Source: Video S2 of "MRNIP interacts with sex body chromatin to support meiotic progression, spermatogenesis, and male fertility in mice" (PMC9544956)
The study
The authors examine male mice lacking Mrnip, which encodes a nuclear protein previously linked to DNA double-strand break repair, and ask what it does in the testis and in male fertility. Heterozygous (Mrnip+/-) littermates serve as controls.

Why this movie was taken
It is part of the sperm motility analysis. Material extracted from the cauda epididymis of a Mrnip-/- male was incubated for 30 min at 37 °C in human tubular fluid medium with serum albumin (capacitating conditions), diluted, and recorded with a Hamilton Thorne CEROS II computer-assisted sperm analysis (CASA) system. A companion movie shows a heterozygous control. Single panel: bright objects on a dark background; no fluorescent marker is mentioned. The logo at lower left is the instrument maker's. The paper does not explain the blue rectangle or the red and yellow marks on some objects; they are probably software overlays. Playback is in slow motion; the frame interval is not stated, and there is no clock or scale bar.

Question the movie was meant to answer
What does the epididymal extract of a Mrnip-/- male contain, and how much, if at all, do the objects in it move?

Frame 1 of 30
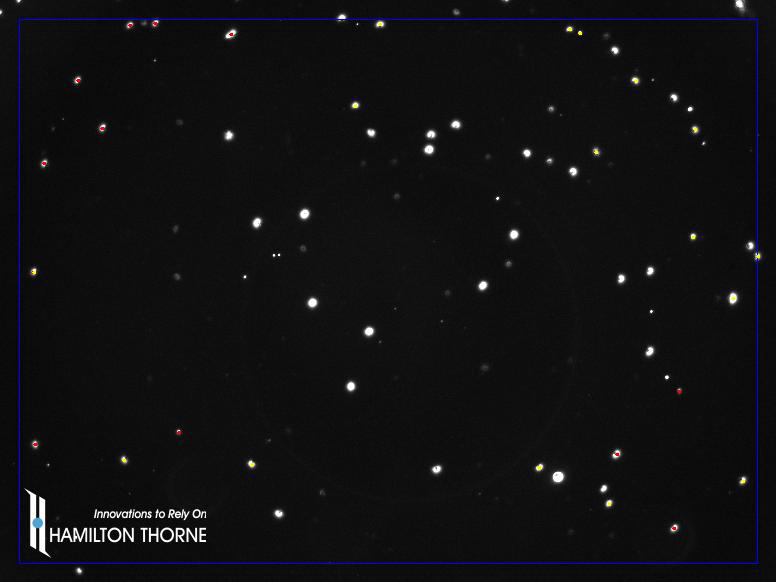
The cauda epididymis normally stores mature sperm, and this sample shows what a male lacking Mrnip delivers there instead. In a fertile mouse, spermatocytes repair programmed double-strand breaks as homologous chromosomes pair and recombine, then divide into round spermatids that remodel into sperm with a hooked head and a long flagellum. These sperm mature along the epididymis, and in warm, albumin-containing medium their dynein-driven flagella should beat vigorously. The recording therefore tests both whether germ cells completed this program and whether any product can swim.

Here the extract consists of scattered, compact, mostly round bodies of varied size, some with a notched or crescent-like bright rim, plus much smaller specks. None carries a visible flagellum. That absence is informative, because the companion heterozygous recording resolves long tails even on sperm that lie still; hooks are too fine to see in either. The larger bodies are probably immature or degenerating germ cells shed from the seminiferous epithelium, and the specks cell fragments. Detached sperm heads, epithelial cells, blood cells or residual bodies remain possible, and the control extract also holds some round, tailless bodies. If most are germ cells, they would fit a failure before sperm formation, as expected from defective meiotic repair, but this frame cannot place the arrest. Motility cannot be judged from one frame.

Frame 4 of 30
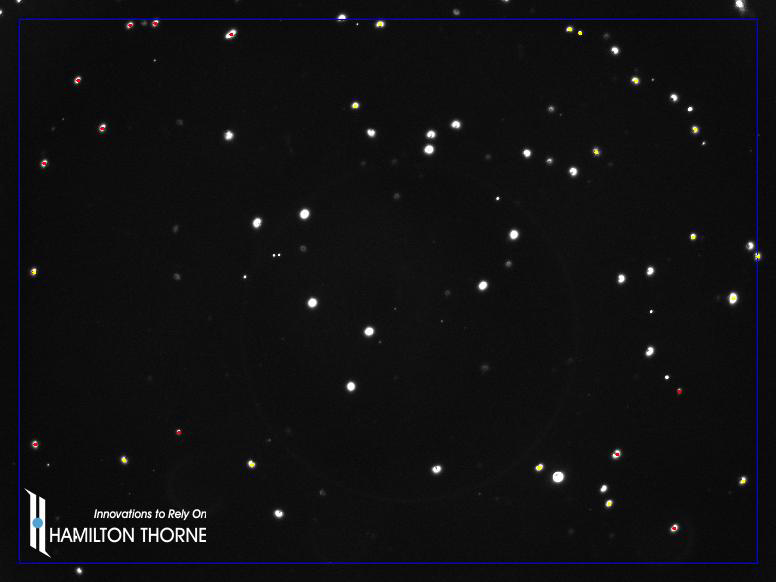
Nothing in this extract propels itself over these frames. Every large round body, notched body and fine speck holds its position and outline, with no head wobble, rotation or flicker at its edge that would betray a beating flagellum. A motile mouse sperm swings its head from side to side with each dynein-driven beat, even when it makes little headway, and stirs nearby particles. The specks here stay put too, so there is no sign of such stirring or of bulk flow in the chamber.

This fits the earlier reading of the bodies as cells or cell remnants without a working flagellum, probably germ cells lost before they built one. Stillness alone cannot separate that from dead or immotile sperm; the rounded shapes carry that argument. Because the frame interval is not given and only a few frames have passed, slow or intermittent movement is not yet excluded.

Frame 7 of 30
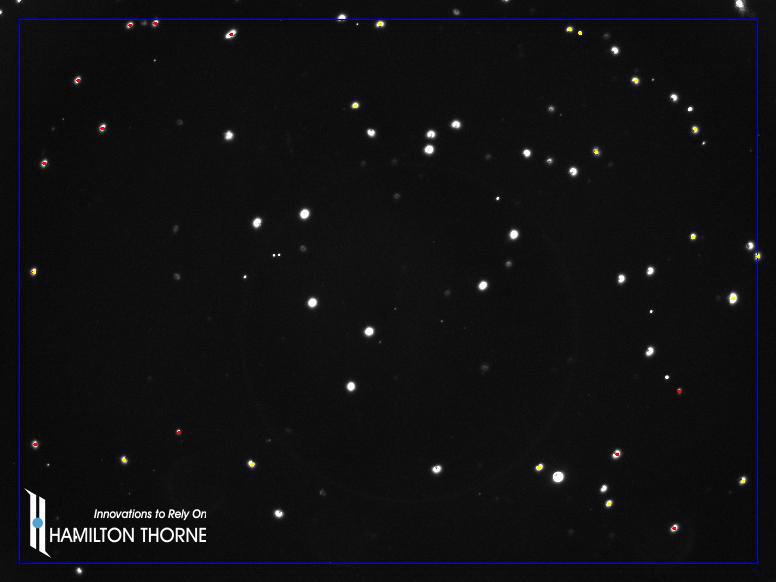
The extract remains motionless: no body swims, turns or wobbles over these frames. Each oval body keeps its axis and each notched body keeps its notch facing the same way, although a notch that comes from the lighting would stay put even on a rolling cell. Paired bodies and neighbouring specks also keep their spacing, which fits cells and fragments that have settled or stuck to the chamber floor.

How strongly this argues against flagellar activity depends on the unstated frame interval, and the heterozygous control offers a guide. There, over a comparable three steps, motile sperm visibly rebend their tails and carry their heads about a third of the width of one of the larger bodies seen here. If both movies were recorded at the same rate, as seems likely, a vigorous sperm in this extract would already have given itself away. The stillness fits round cells without working flagella, but says nothing about whether they are alive or at which stage they were lost.

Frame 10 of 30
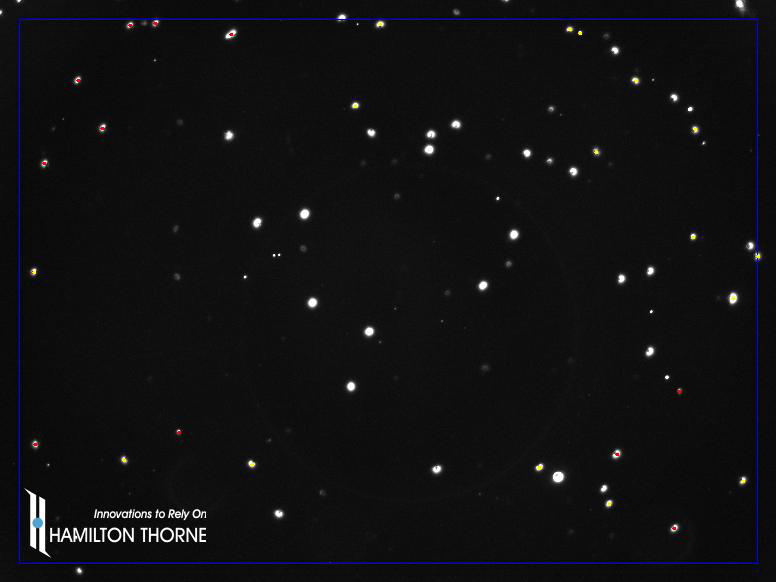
The extract still shows no motility: over these frames no body changes place, turns its notch or wavers at its edge, which extends the evidence against beating flagella to a third of the recording.

The faint, soft-edged bodies add one point. They also hold position and brightness, so they are neither drifting nor visibly sinking or rising. They probably lie at another depth, although cells that scatter little light, such as emptied or lysing ones, could look the same. My earlier suggestion that the cells and fragments have settled or stuck to the chamber floor may therefore not apply to all of them. Even the smallest specks, which should jiggle by Brownian motion if free in the fluid, show no clear displacement. Either they are attached, or the time covered is too short for such small steps to show, so their stillness cannot confirm adhesion.

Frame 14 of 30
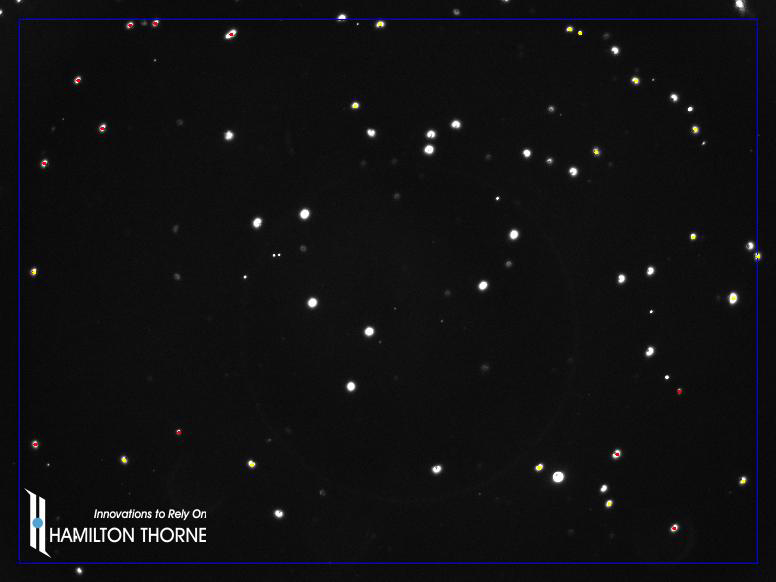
The extract stays inert: the same bodies and specks occupy the same places, and none begins to move, so nearly half the recording now passes without a visible burst of intermittent flagellar activity. The two neighbouring specks near the middle keep their spacing and orientation, and the faint bodies beside them neither sharpen nor fade.

No swimmer crosses the field either, but this says little about the rest of the chamber. In the heterozygous control, even the fastest sperm followed cover only about a twentieth of the field's width in the whole thirty frames, so few swimmers from elsewhere would have time to enter this view. The evidence concerns the objects already in sight. The likeliest reading remains that this male's cauda holds mainly rounded cells and fragments without working flagella, probably germ cells lost before completing sperm formation. The stillness cannot show whether these cells are alive, or connect their loss to a particular meiotic defect; that needs evidence from the testis.

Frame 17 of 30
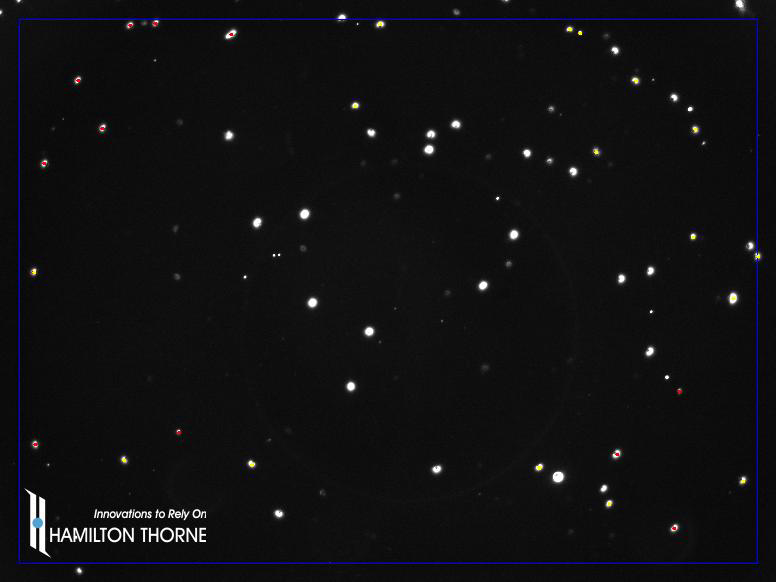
The extract again shows no motility: no body swims, turns or wavers, and the cells keep their outlines and brightness, so none visibly swells, bursts or fades either. Lack of lysis over such a short span does not show that they are alive, because dead or fixed-looking cells could persist just as well.

The notch is a poor guide to what these cells are. Bodies near the centre of the field are mostly evenly bright, whereas the notched ones lie mainly farther out, most with the notch facing roughly inward, so uneven illumination probably creates much of it. A notch should not be read as a crescent-shaped nucleus or sperm head. The unchanged positions and, above all, the lack of visible tails still favour round cells and debris, probably including germ cells lost before sperm formation.

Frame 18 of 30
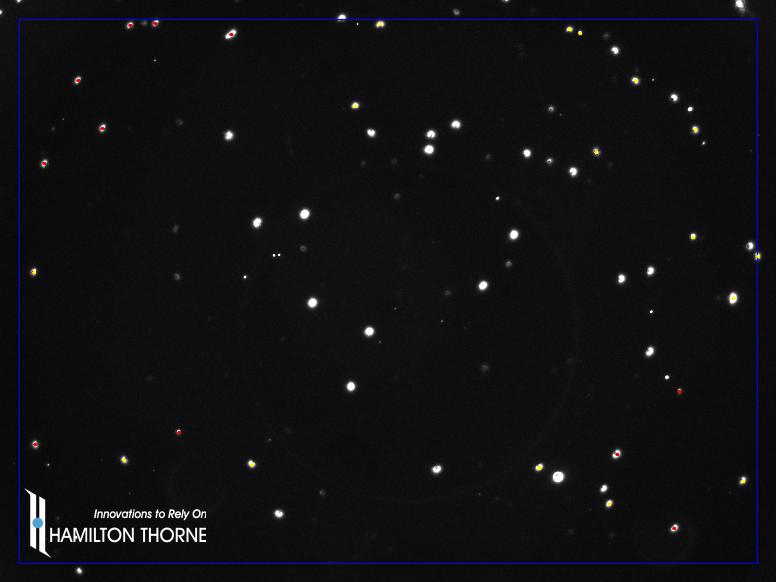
The extract did not visibly change: in the single step since the last note, every cell and speck kept its place and outline, including those in the area compared most closely, where differences amount to no more than image noise. No cell shows a head swing or a beating tail.

One step cannot exclude slow or intermittent movement, but it does weigh against a fast beat. In the heterozygous control, a motile sperm typically shifts its head by about a fifth of the width of one of these larger bodies between consecutive frames, which would be easy to see here if the two movies share a frame rate. The reading is therefore unchanged: the cauda of this Mrnip-/- male supplies rounded cells and fragments with no detectable flagellar activity, probably including germ cells lost before they formed sperm.

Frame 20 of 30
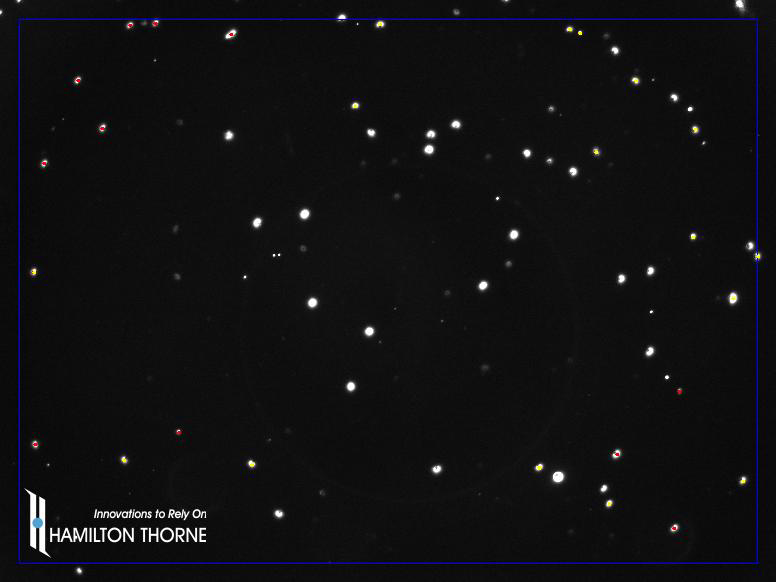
The extract again did not visibly change: across two more steps no cell or speck swims, turns or wavers. The objects the software marks are as still as the unmarked ones, and none carries a drawn trail. In the heterozygous control the same software draws trails along the paths of swimming sperm, so it appears to have found no swimmer here.

The medium helps narrow the explanation. In normal mouse sperm, bicarbonate raises cAMP through soluble adenylyl cyclase and the flagellum beats faster (PMC2991337). Sperm that formed but failed to respond should still show their tails, as the still sperm in the control do, whereas these bodies are compact and tailless. The simpler reading is therefore that most have no flagellum for this signal to act on, probably because they were lost before building one. This movie contains no motile cell of its own, but control sperm swim in the companion recording, so if both were prepared alike the medium and handling are unlikely to be the cause.

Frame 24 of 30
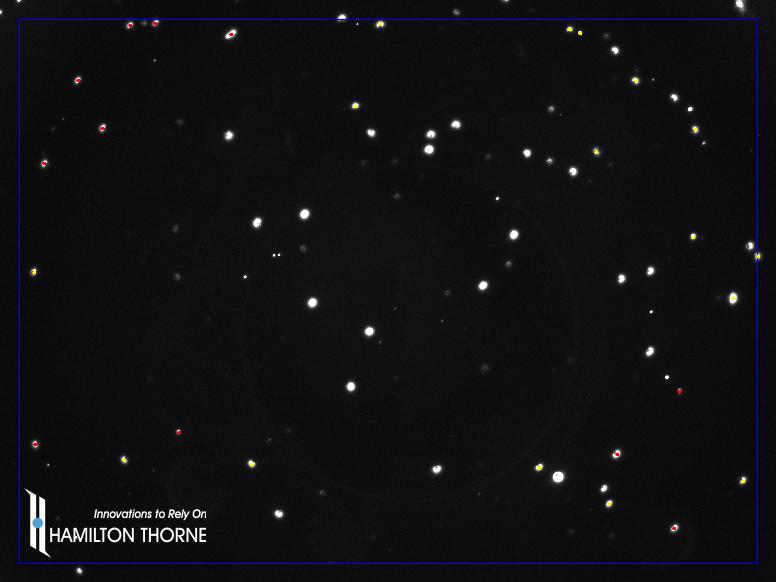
The extract remains inert: over four more steps no cell or speck swims, turns or wavers. The few oval bodies, the ones most open to being read as sperm heads, keep their long axes fixed, so they show no side-to-side swing from a beating flagellum. One near the edge of the field is about twice as long as wide, within the range of a control sperm's head end, yet no tail trails from it.

Finding such cells in the cauda does not require them ever to have moved. In normal males, testicular fluid and contractions of the duct wall carry even sperm along most of the epididymis, so round germ cells shed from a failing seminiferous epithelium could arrive the same way; mice lacking Sox30, which arrest as round spermatids, have abnormal germ cells but no sperm in the caput and cauda (PMC5732304). That is probably their route here, although the movie shows only the endpoint.

Glare could round off a small head, so a few detached heads or sperm with lost or coiled tails cannot be excluded. Ordinary immotile sperm are less likely, because in the control their tails show clearly.

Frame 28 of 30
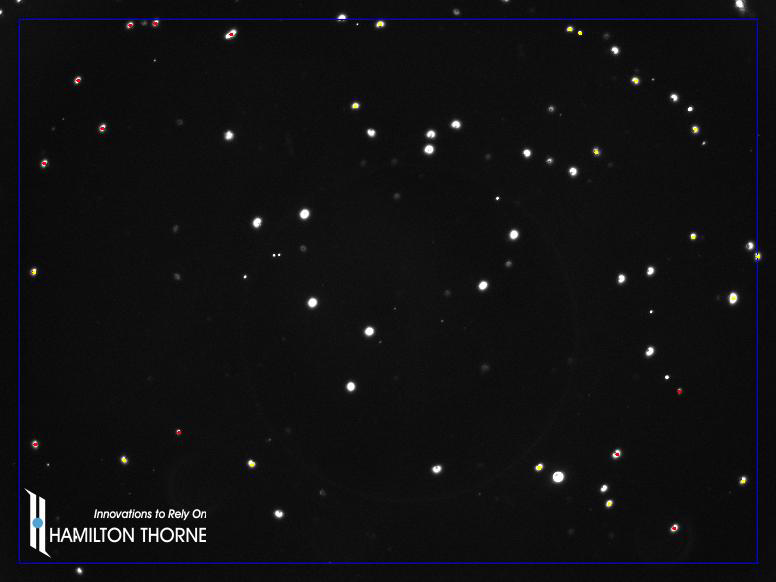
The extract did not visibly change: over four more steps every cell and speck kept its place and outline, and no cell swam, turned or wavered. With the recording nearly over, no cell has shown a flagellar beat, so detectable motility in this field is nil, though the time covered is still unknown.

How much the cauda contains is harder to judge. Several dozen bright bodies lie in view but no tailed sperm, whereas a single field of the heterozygous control holds dozens of tailed sperm, both swimming and still. Without the dilutions this contrast cannot be turned into a sperm count. Some round, tailless bodies lie among the control sperm too, so part of what is seen here may be ordinary luminal cells or debris left conspicuous by the absence of sperm. If most are lost germ cells, they probably underestimate the loss: apoptotic germ cells are normally engulfed by Sertoli cells (PMC5605700), so only those shed into the tubule lumen can reach the epididymis. Whether that happens here needs testis sections, not this movie.

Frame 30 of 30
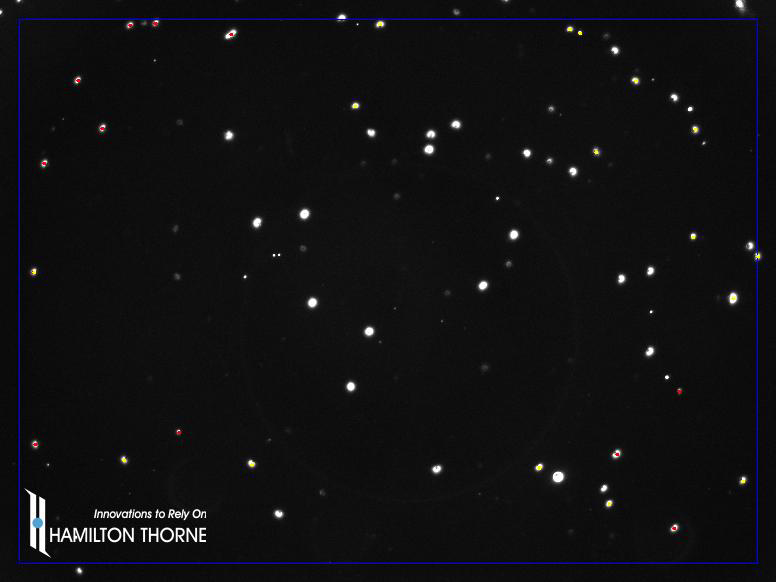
The extract did not visibly change over the last two steps: every cell and speck kept its place and outline, so the recording ends without one detectable flagellar beat in this field. Even from first frame to last, no bright body shifted by more than about a twentieth of the width of a large one.

If this field is representative, natural fertilization would be very unlikely. In mice, sperm must be motile, among other requirements, to pass the uterotubal junction and later penetrate the egg's coat, so cells this still would probably not get beyond the uterus, whatever they are.

Their identity decides where the fault lies. Round germ cells would point to loss in the testis, consistent with failed meiotic repair, while complete but still sperm would suggest a later defect in the flagellum, its energy supply or survival. The second is poorly supported, because still sperm in the heterozygous control show clear tails and nothing here does. Tailless or broken sperm remain possible: higher magnification with nuclear, acrosome and tail markers would be needed to decide, and a viability dye to tell live cells from dead.

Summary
In a fertile male, spermatocytes repair programmed DNA breaks, complete meiosis and form hooked, tailed sperm. The cauda stores these sperm, and in warm, albumin-containing medium their dynein-driven flagella beat vigorously. The companion heterozygous recording shows this: dozens of sperm with visible tails, many swimming and others still. This Mrnip-/- extract instead shows several dozen compact, mostly round or oval bodies, fainter soft-edged bodies and fine specks, with no visible tail (frame 1). From frame 1 through frames 10, 17, 24 and 30, these bodies keep their places, orientations and outlines; no bright body shifts by more than about a twentieth of the width of a large one. No body visibly swells or bursts either, though that does not show that the cells are alive.

The bodies are probably germ cells shed from the testis before they built a flagellum, with fragments among them, but detached heads, tailless sperm and non-germ cells remain possible. Loss of germ cells would fit failed meiotic repair, which this movie cannot show directly. With no clock, I can give only frame numbers, and the real duration is unknown.

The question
The movie answers most of it for this field. On movement the answer is clear: frames 1 through 30 show no detectable motility, in marked or unmarked objects, and no software trail is drawn. In the control, motile sperm move visibly within one to three frames, so if the frame rates match, the recording is long enough to catch a vigorous beat. Slow or rare movement outside this interval is not excluded.

On content, the extract holds mostly compact bodies plus specks, with no recognizable tailed sperm; frame 1 shows this as well as any. Hooks cannot be resolved in either movie, but tails can be in the control, so their absence here is meaningful. Some round, tailless bodies occur in the control too, so the bodies' identity stays uncertain.

On amount, several dozen bright bodies are in view, but without the dilutions they give no sperm count. One field from one male per genotype cannot establish how consistent the difference is.

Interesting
1. The bodies vary widely in size, from fine specks to one especially large round body low in the field, about a fifth wider than the other large ones. The extract may mix germ-cell stages, fused cells and fragments, although brightness and focus also alter apparent size. Confidence is low. DNA-content cytometry, with meiotic and acrosome markers, would test it.

2. Round, tailless bodies also lie among the tailed sperm of the heterozygous control. Part of this extract may therefore be cells or debris present in any cauda, made conspicuous because sperm are missing. Confidence is low to moderate. Counting round cells at known dilution in both genotypes, with germ-cell and epithelial markers, would separate shed germ cells from this background.

3. Even the finest specks show no clear displacement between frames 1 and 30, although free particles of this size should jiggle by Brownian motion. The recording may be too brief for such small steps to show, or the specks may be stuck to the glass or held in viscous material. Confidence is low. Longer timed recordings with added tracer beads would help decide.

